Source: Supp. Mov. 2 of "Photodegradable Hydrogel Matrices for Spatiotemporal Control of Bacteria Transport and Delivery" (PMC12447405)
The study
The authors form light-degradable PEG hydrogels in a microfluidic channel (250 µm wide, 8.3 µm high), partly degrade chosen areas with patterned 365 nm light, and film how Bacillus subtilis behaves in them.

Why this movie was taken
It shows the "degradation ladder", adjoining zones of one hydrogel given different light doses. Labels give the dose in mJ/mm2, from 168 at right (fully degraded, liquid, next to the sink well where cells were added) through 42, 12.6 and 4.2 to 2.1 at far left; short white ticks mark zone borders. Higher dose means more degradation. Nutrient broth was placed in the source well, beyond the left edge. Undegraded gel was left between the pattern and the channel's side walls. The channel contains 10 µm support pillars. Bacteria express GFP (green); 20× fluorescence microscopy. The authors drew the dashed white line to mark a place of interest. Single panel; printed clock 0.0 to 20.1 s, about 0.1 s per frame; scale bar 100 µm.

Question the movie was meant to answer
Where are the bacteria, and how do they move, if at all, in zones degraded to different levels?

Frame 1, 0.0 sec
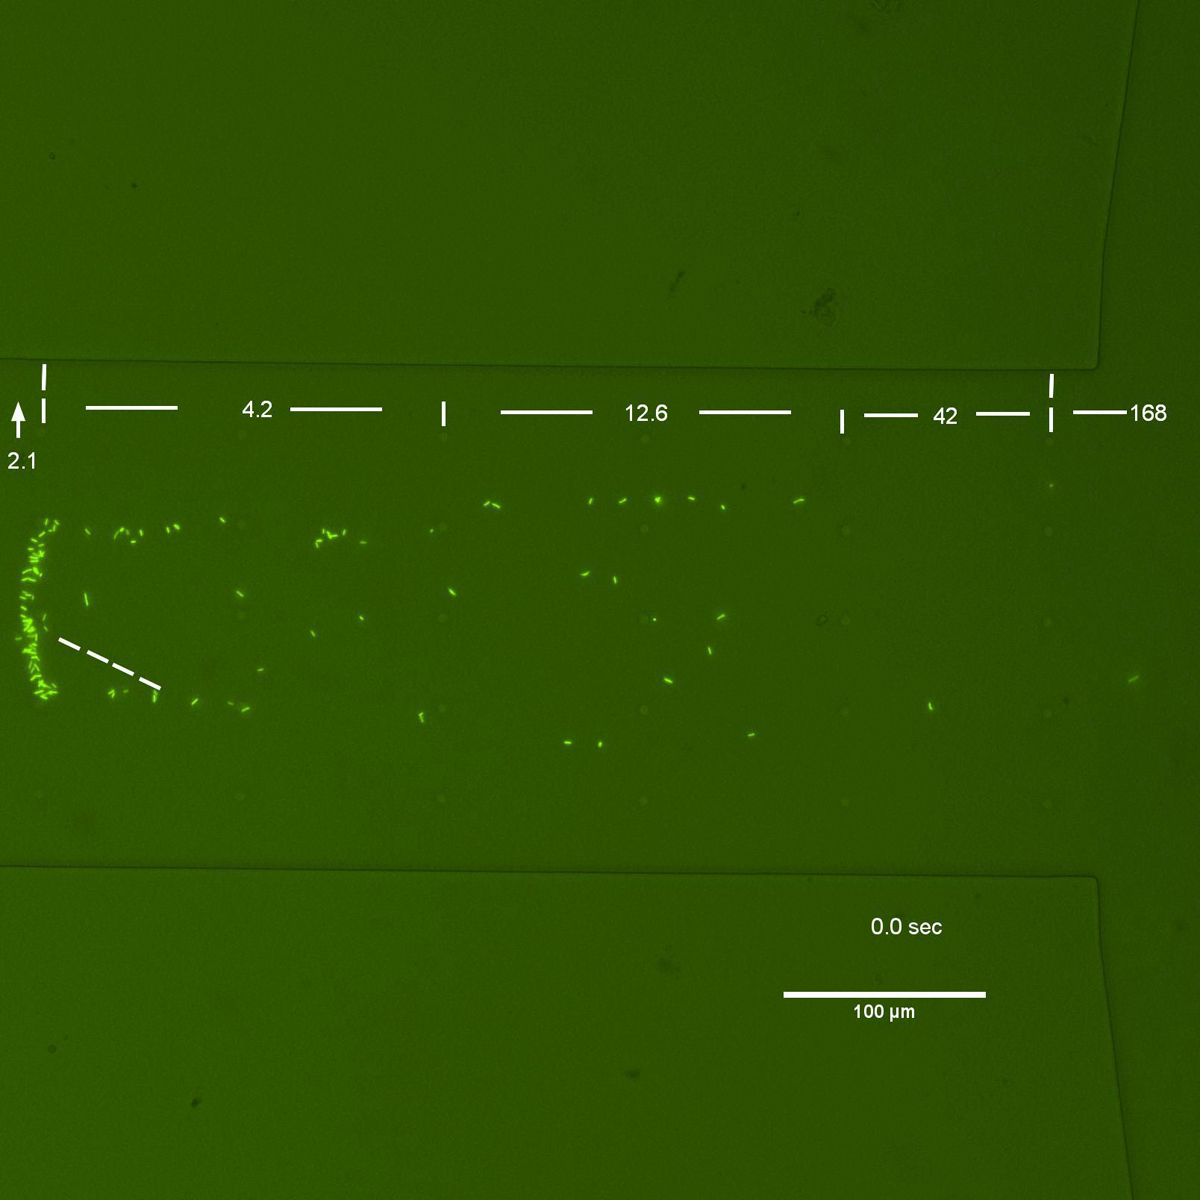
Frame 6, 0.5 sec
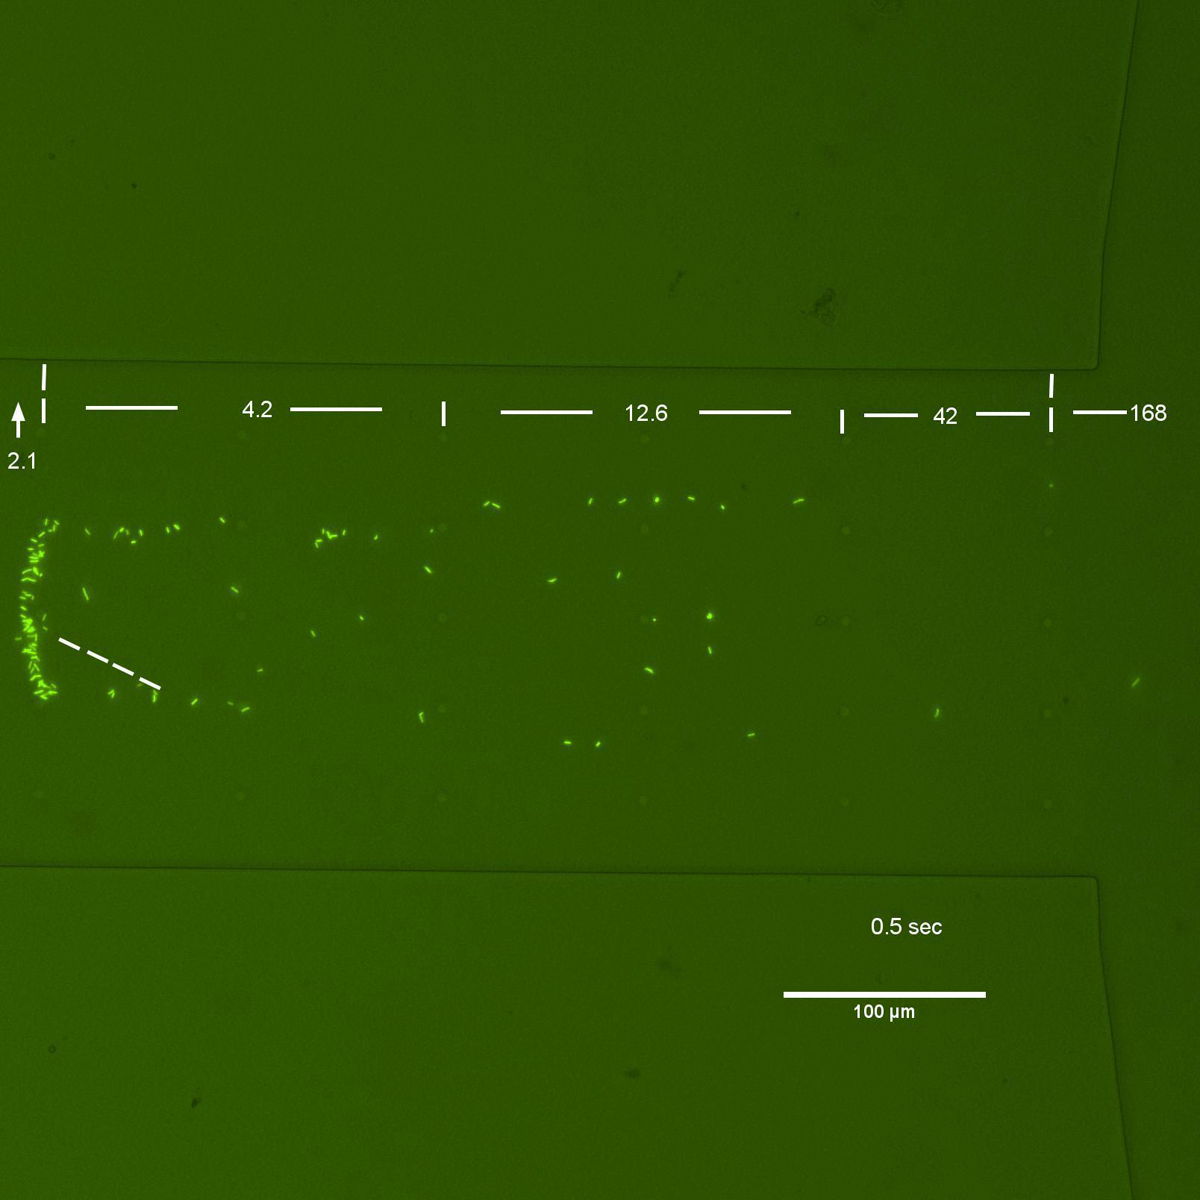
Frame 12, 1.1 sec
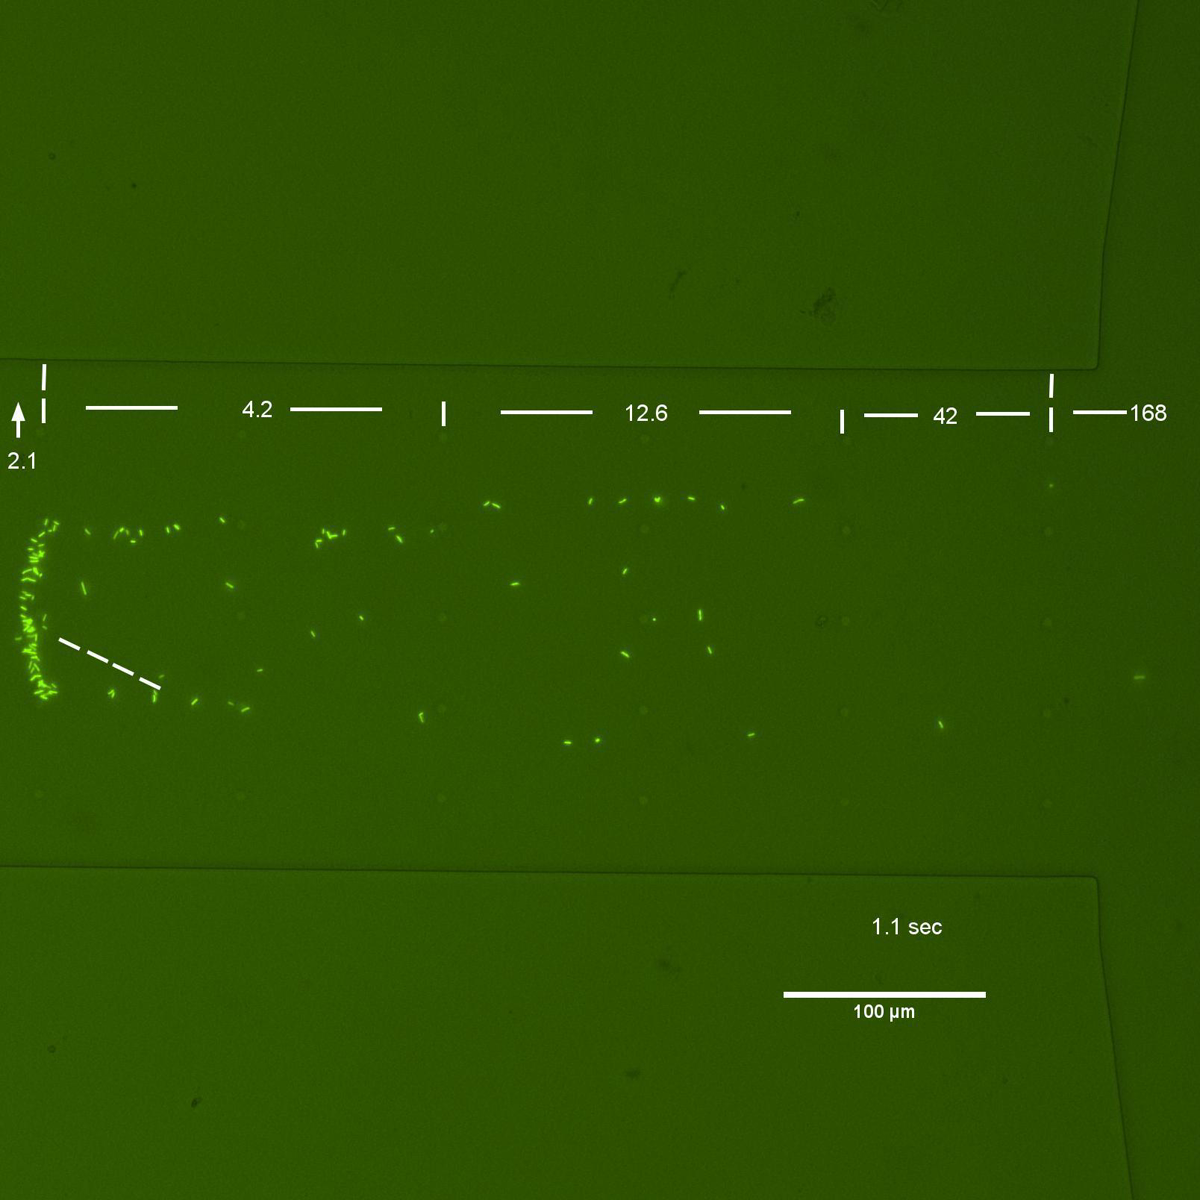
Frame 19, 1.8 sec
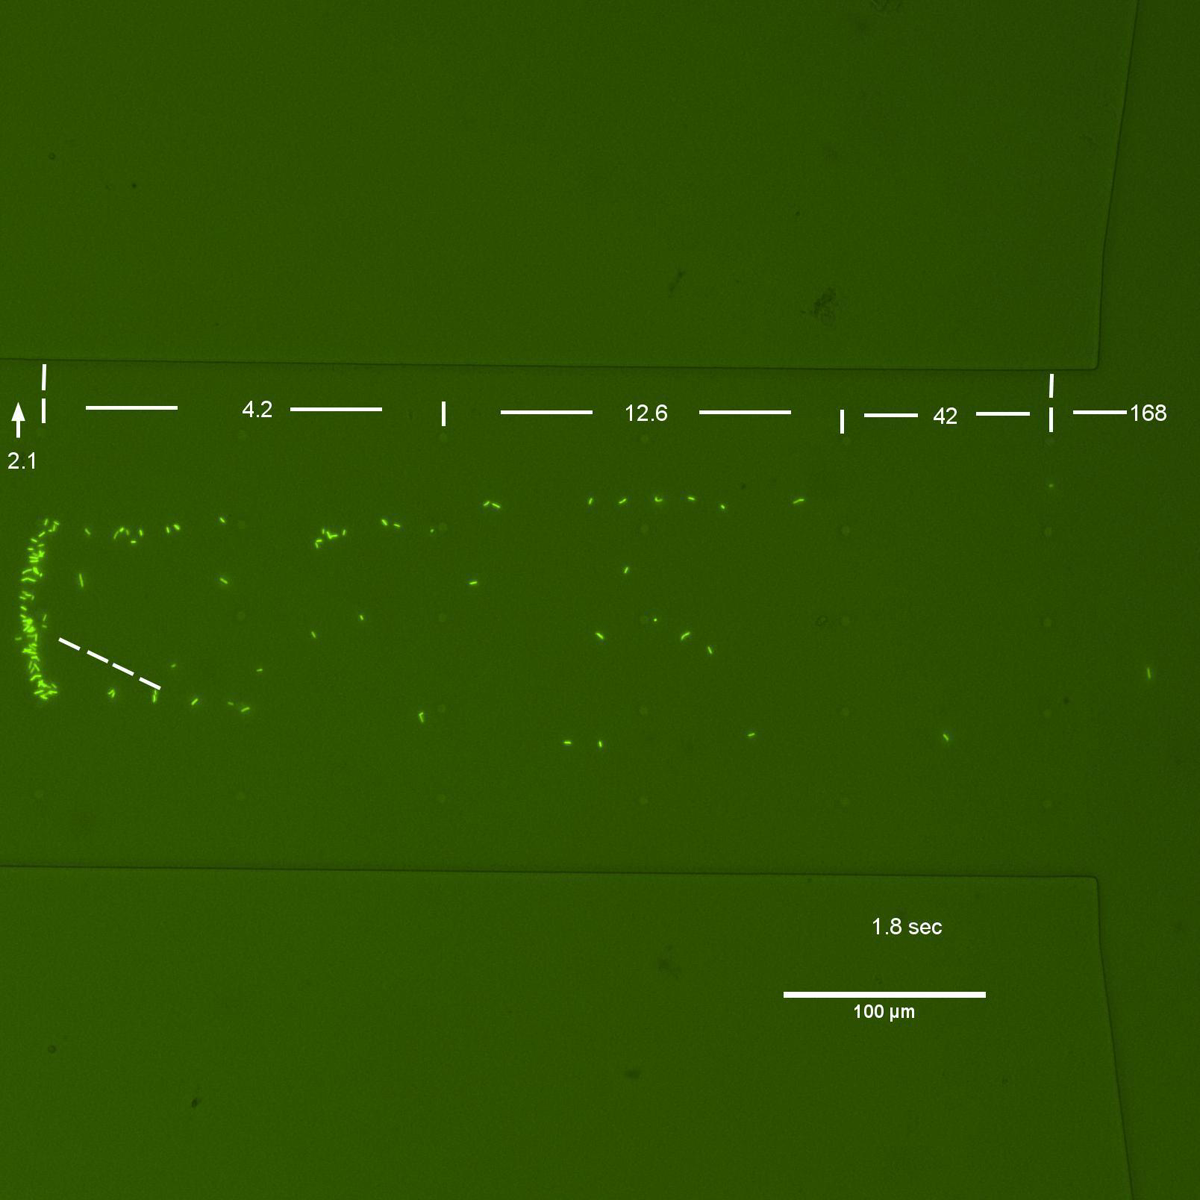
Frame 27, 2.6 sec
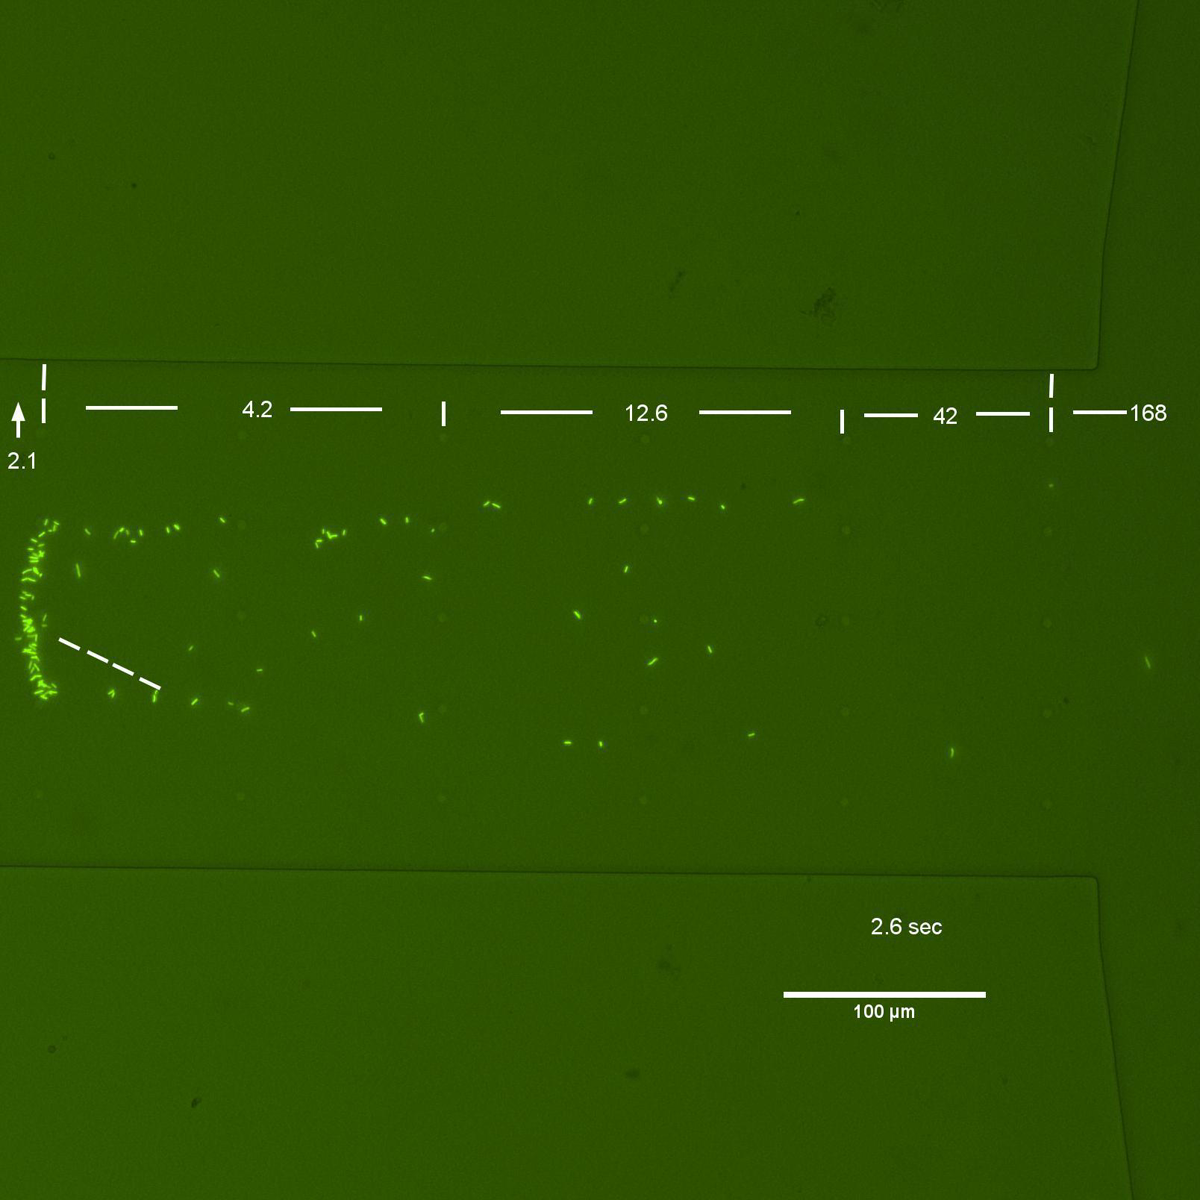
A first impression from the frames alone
Straight fast runs occur in the less degraded gel, while the cells in the most degraded zones wobble or rotate and hardly advance. Seen: sustained runs of 25-40 µm/s occur in 12.6 and 4.2. The fastest (about 40 µm/s) is in the last part of 4.2, just before the barrier. The cells in 42 and 168 swing or rotate with little net travel for most of the movie. This is the reverse of a simple 'more gel, more drag' picture. Established: for E. coli in polymer solutions, others report suppressed tumbling and body wobble and faster translation. Inference: residual or released PEG may stabilise the flagellar bundle and straighten runs. The strongest alternative is sorting: good swimmers have already moved up the ladder and poor ones remain behind. With about one cell in each outer zone, these cannot be separated here.

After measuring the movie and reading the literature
Fast runs in stiff gel: too few cells
In this clip several bacteria in the less degraded gel swim straight and fast while the only moving cell in each of the two most degraded zones zigzags, but slow and stuck cells share the same gel and no cell is filmed entering or leaving the outer zones, so the clip does not show that more gel makes bacteria swim faster.

What cannot be tested comes first. No cell is filmed crossing the 42 or 168 border, there are no early frames, and nobody measured the fluid. Each outer zone holds 1 moving cell. A zone effect or its cause cannot be shown here.

The contrast between cells is real. Several cells in 12.6 and 4.2 run smoothly at 20-38 µm/s, while the moving cell in 42 and the one in 168 swing by about 30-55°. But the 42 cell does advance: 16-19 µm in 5 of 10 two-second blocks, before turning back. Its median path speed matches that in 4.2.

The contrast does not simply follow the gel. In 4.2, 23 of 35 track segments hardly move, and there are slow movers of 5-14 µm/s, some with large swing. In one encounter a fast and a slow cell pass, each keeping about its own speed. Of 3 fast cells followed from 12.6 into 4.2, one keeps its speed, one slows and one speeds up from about 22 to 31 µm/s.

Several measurements go against my reading. The cell that sped up agrees with the finding. Cells also change with time: one fast cell stops in 4.2, and the slow cell's swing halves without a zone change. In Movie 1, 356 track segments in liquid are less straight (0.89 against 0.98), and at the lowest plausible scale their fast tail is below that of 4.2; at a larger scale it is above. Stuck cells were filtered out, so the share that swims is unknown. Movie 3 shows no clear speed trend among moving segments, but misses fast cells.

Individual differences plus tiny samples remain the best account (about 0.6). Bundle steadying by PEG is unsupported rather than excluded (about 0.1): it resembles known effects in polymer solutions (PMC4938119, PMC9251625), but in the first of these PEG was Newtonian and the speed gain was credited to elasticity. Sorting is untested.

The source paper reports smoother paths in gel and occasional faster runs in lower degradation, citing this movie. Its Fig 7A plots the opposite mean trend. My medians with stuck cells included, 0.9 and 1.0 µm/s, come near its low values, but my means, 4.4, do not, so the idea that stuck cells lower that plot is only a lead.

Verdict: a contrast between a few individual cells, overread as a zone effect; what is sound in it is largely in the paper.

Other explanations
1) Residual or released PEG steadies the bundle and speeds swimming (about 0.1). For: low swing in fast cells; 1 of 3 crossers sped up; wobble and speed anticorrelate in polymer fluids (PMC4938119, PMC9251625). Against: slow, swinging and stuck cells in the same 4.2 gel; 2 of 3 crossers did not speed up; PEG was a Newtonian control in PMC4938119 and speed gain was given to elasticity; the well was rinsed of PEG by-products. Untested: local fluid, soluble PEG control.
2) Confinement reduces turning without raising speed (about 0.4, for straightness only, compatible with the best explanation). For: Fig 6, Fig 7B for 12.6 and 42, straightness in Movie 1 liquid versus 4.2. Against: Fig 7B has the highest directional change in 4.2; Movie 3 line geometry forces straight paths.
3) Sorting of good swimmers up the ladder (about 0.35 as contributor). For: fast and slow cells coexist. Against: slow movers also reached 4.2; cells change speed with time. Untested: early frames.
4) Imaging or tracking artefact (about 0.05). Stuck cells stay still in the same frames; the 168 cell is dim (peak 45-70), so depth may distort it.
5) Flow (below 0.03): cells move in different directions at once.

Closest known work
Nearest, opened: PMC12447405 (source; same movie; smoother tracks in gel and occasional higher speeds in lower degradation are stated; opposite mean trend plotted). PMC4938119 (opened): E. coli in polymer solutions tumble and wobble less and swim faster (8.3 to 12.4 µm/s in CMC); many cells, liquid, another species. PMC9251625 (opened): up to 80% faster with less wobble in dilute colloids and polymers. PMC8333305 (opened): C. difficile runs longer and straighter in PVP or mucin, slower at the highest PVP. Search openings only: PMC6502825 (hopping and trapping), PMC12205082 (P. putida in agar), PMC8563000 (ordered phenotypes in migrating groups). Left as new: only a count of 1 wobbling cell in each outer zone, too little for a claim, and a mismatch between moving-cell speeds and Fig 7A.

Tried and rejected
Splice and repeated-frame check: clean. First script failed on the scale bar, repaired in a check. Track 10's drop from about 28 to 6 µm/s near f82 as one cell changing gait: rejected, two cells meet and the labels swap. Track 11's jump from 13 to 28 µm/s comes with a size change from 37 to 91 px and a meeting with track 23, so it was not used. Fig 3B's bar as scale for Movie 1: rejected because the pocket would exceed the 250 µm channel; a range was used. Corrected on re-check: the 42 cell nets 16-19 µm in 5, not 4, of 10 blocks; track 23 border means are 22 to 31; 'most Movie 1 cells swim' was dropped because stuck cells were filtered out.

